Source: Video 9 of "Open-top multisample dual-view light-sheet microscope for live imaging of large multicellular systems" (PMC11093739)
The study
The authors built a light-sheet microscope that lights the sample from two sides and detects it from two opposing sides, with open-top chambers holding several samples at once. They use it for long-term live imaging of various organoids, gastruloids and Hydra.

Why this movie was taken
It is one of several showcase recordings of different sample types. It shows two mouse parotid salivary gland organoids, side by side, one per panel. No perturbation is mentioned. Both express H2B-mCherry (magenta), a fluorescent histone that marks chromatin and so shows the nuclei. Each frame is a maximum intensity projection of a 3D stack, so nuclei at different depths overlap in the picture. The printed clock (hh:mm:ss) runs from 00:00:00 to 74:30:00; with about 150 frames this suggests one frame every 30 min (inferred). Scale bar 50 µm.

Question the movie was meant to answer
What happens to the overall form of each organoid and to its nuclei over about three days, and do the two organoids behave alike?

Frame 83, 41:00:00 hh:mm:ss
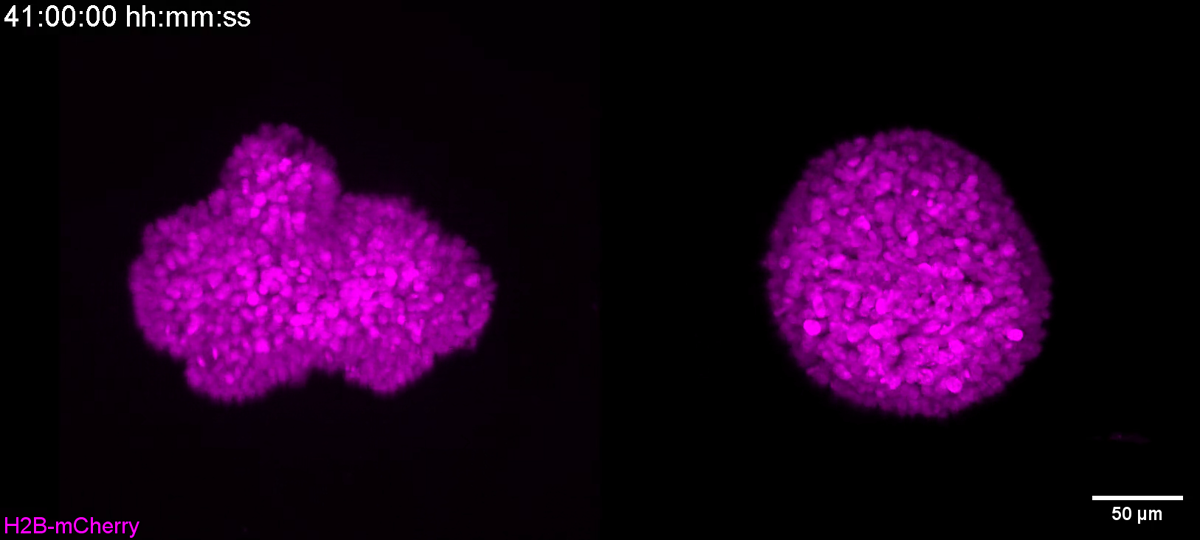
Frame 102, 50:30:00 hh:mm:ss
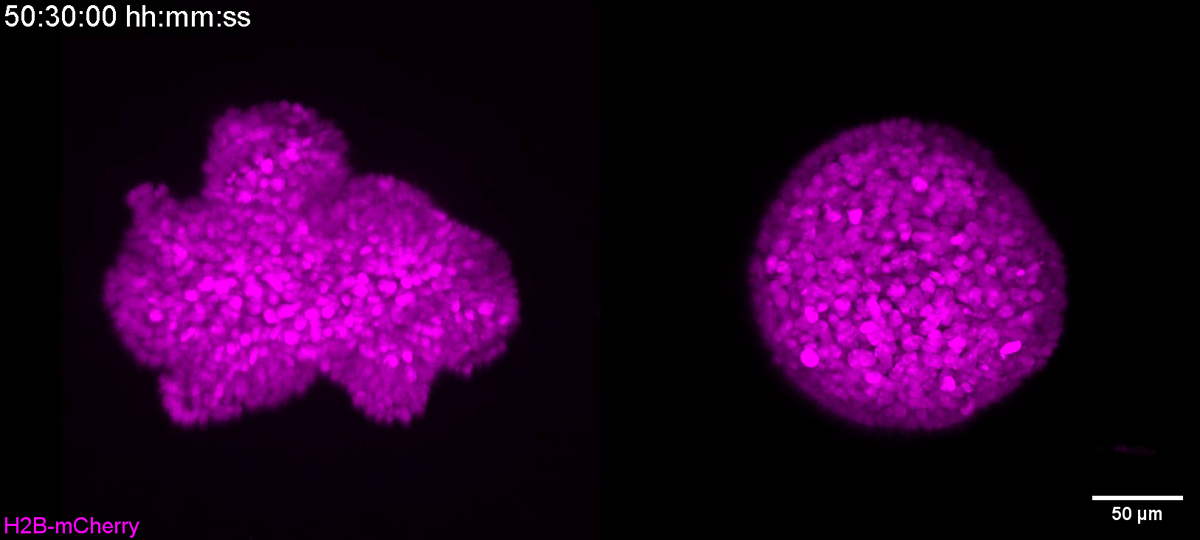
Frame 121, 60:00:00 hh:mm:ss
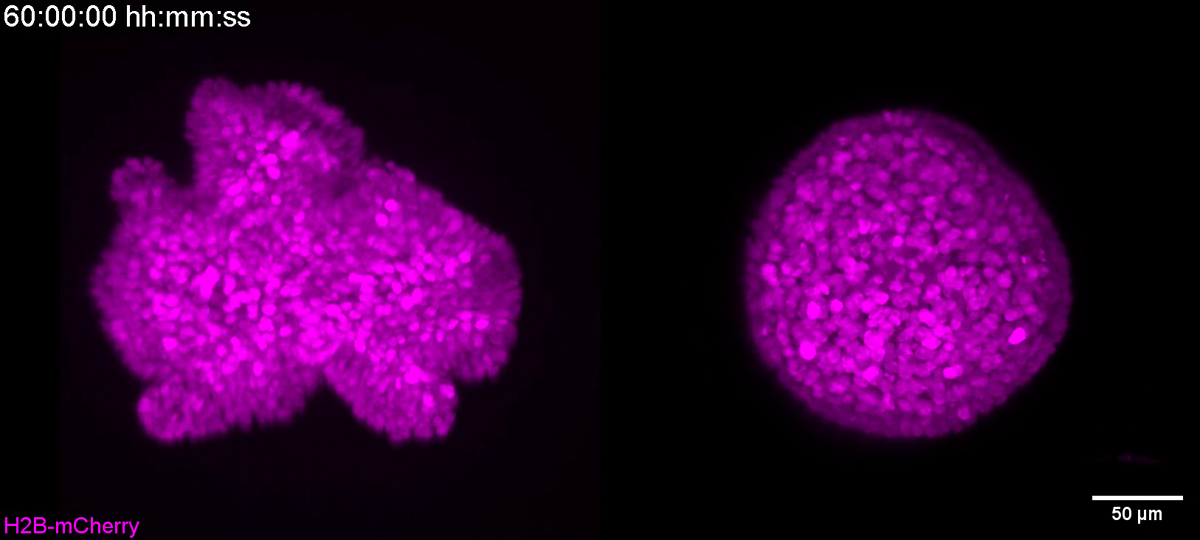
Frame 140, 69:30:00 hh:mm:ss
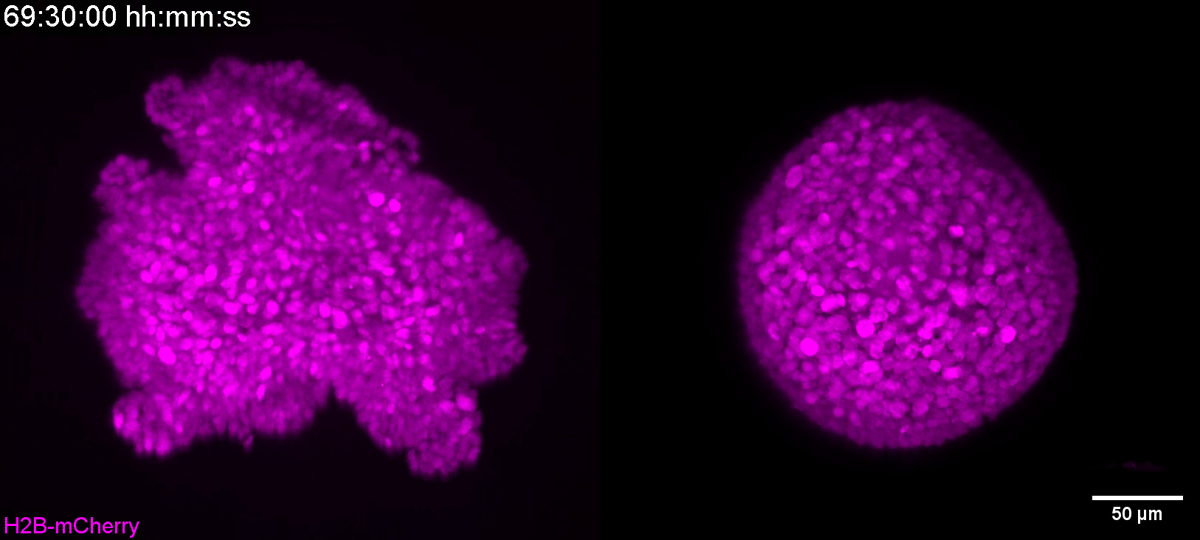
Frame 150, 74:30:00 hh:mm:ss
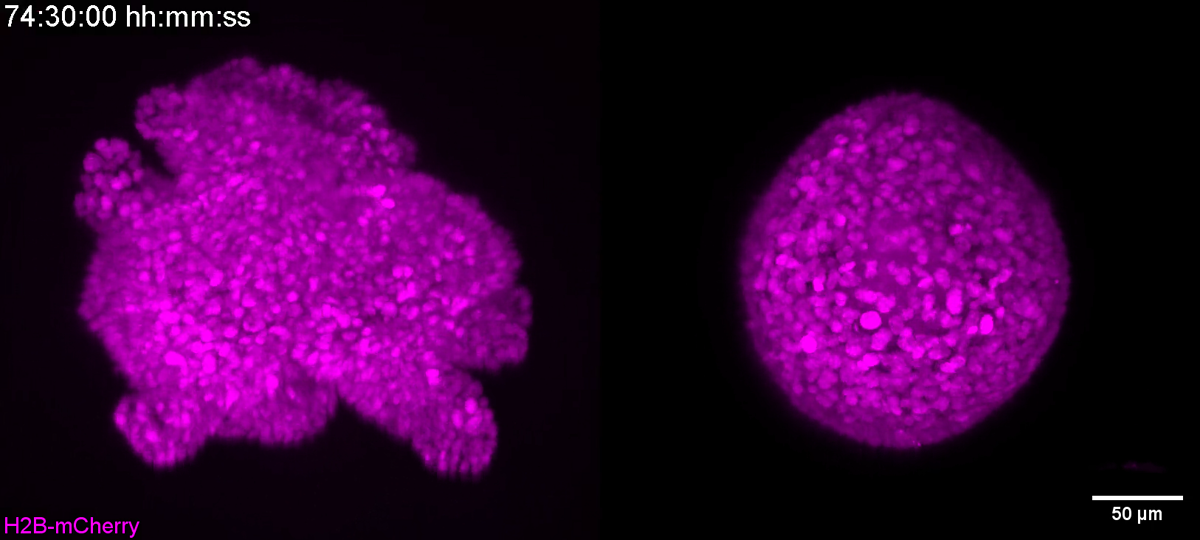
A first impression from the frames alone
Several terminal knobs show nuclei around a darker interior, possibly small lumens forming at the tips. The lower left tip shows a rim of nuclei around a dark interior at about 46:30. The small bud beside the upper lobe shows spaced nuclei with dark gaps from about 65:30, and the upper left knob does so after 72:00. The central body shows no comparable gap, though overlapping nuclei would hide one there. Repetition in separate tips suggests a shared process: local hollowing into acinus-like units, or loosening of cell contacts. This would place lumen formation at the ends of branches (inference).

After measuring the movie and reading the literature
Nucleus-poor centres in two salivary buds, lumen untested
In one mouse salivary gland organoid, two of three named outgrowths show nuclei around a darker centre for some hours, but flattened images of nuclei alone cannot tell whether that centre is a cavity, cell cytoplasm, a dim cell or loosened tissue.

The test that would decide this could not be run: there are no optical sections and no membrane, apical or death markers for this sample. What follows concerns nuclei in flattened images of one organoid.

Two of the three named tips show the pattern. The upper-right bud forms a ring of nuclei about 19 µm across around a darker middle at frames 136-142, trackable over 139-146. The upper-left knob shows a gap on and off from about 58 h, earlier than first reported, and ends as a cluster of separated nuclei. The lower-left tip shows only shallow, refilling gaps.

The contrast with the body fails. The two upper knobs exceed most of the left organoid's edge, but its core has gaps too, and the core of the unbudded right organoid has far more. By area, gaps are commoner in the left core than at its edge, and tip gaps last no longer. The deepest early edge hole was a cleft.

Is a dark centre more than chance spacing? Cavity-free simulated balls often give moderate gaps. Asked for both depth and width as measured in the upper-right bud, however, solid balls matched in 0 of 120 cases at the smaller radii and 1 of 60 at the largest; equatorial rings matched in 34 of 120 and 59 of 60. This moved me away from plain spacing. But closed hollow shells matched in only 1 of 120 at the smaller radii, so the result supports a ring with a nucleus-poor centre, not specifically a lumen. The simulation is not fitted to the optics, the best frames were selected, and a dim, nucleus-sized body sits in the bud's centre at frames 138-139.

For comparison, one bud in the colon cancer movie kept an enclosed gap of at least 0.25 in 14 of 14 sampled frames over 39 h, though the gap's place shifted. The salivary knobs were less steady.

I put a rosette or small lumen at about 45%, ordinary spacing at 30%, loosening at 12%, a dim cell at 8% and a fold at 5% (inference).

The paper uses the sample as a showcase; Extended Data Fig. 6b and the supplements do not discuss the tips. The nearest known result is lumens near end buds in mouse submandibular organoids; parotid organoids have internal lumens, and live microlumens are known in pancreatic organoids. Only live timing in unstimulated parotid buds would be new, and it is not shown here.

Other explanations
1) Ordinary nucleus-free space in a knob only a few nuclei thick, about 30%. For: simulated cavity-free balls often give gaps deeper than 0.25 (25-50% at 18 px, 75-100% at 24 px radius); an upper-left gap at the frame-118 level arose in 8 of 60 solid balls of 28 px; many gaps elsewhere. Against: solid balls almost never reached depth and area together.

2) Loosening or shedding of cells, about 12%, mainly upper-left, frames 145-150. For: nuclei spread apart with clefts. Against: no obvious shrunken fragments seen; no death reporter; does not fit the tidy upper-right ring.

3) A dim or unlabelled cell in the centre, about 8%. For: the dim body in the upper-right bud at frames 138-139. Against: the centre is darker at frame 140.

4) Fold or cleft seen end-on, about 5%. For: the early edge 'hole' near x450 y375, frames 106-117, is a closing notch. Against: the upper-right ring lies inside one bud.

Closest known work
Nearest: PMC8397473 (opened, passages). Mouse submandibular gland organoids form lumens near end buds of branching ducts with FGFs, retinoic acid and VIP; a caspase inhibitor did not block VIP-induced lumens. Same: salivary organoid, lumens near branch ends. Differs: gland, inducers, end-point images. Left as new, if real: live onset in unstimulated parotid buds.

PMC9174290 (opened, passages): mouse salivary organoids with end-bud-like structures, TJP1+ luminal cells, apoptotic lumen clearance; parotid organoids with internal lumens by electron microscopy. Fixed samples.

PMC7818507 (opened, passages): mouse parotid organoids, lobular; no lumen timing in the passages read.

PMC9445099 and PMC11269295 (opened, passages): pancreatic cancer organoids, live microlumen nucleation and fusion, and hollowing by central cell death. Same kind of process, other tissue.

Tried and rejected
My first preference, ordinary spacing in thin knobs, was lowered from about 50% to 30% after the joint depth-and-area simulation. Ring-minus-centre filter: strongest hits mostly in the right organoid's body; the top left hit was a cleft. Tip-only claim: rejected. Unusual persistence at tips: rejected. Brightness steps or jumps as cause: rejected. Liver organoids (presumed cystic, not sectioned here) show scattered body gaps, so gaps do not locate a lumen. Gastruloids unusable because only some cells are labelled. Intestinal buds too coarsely sampled to judge.

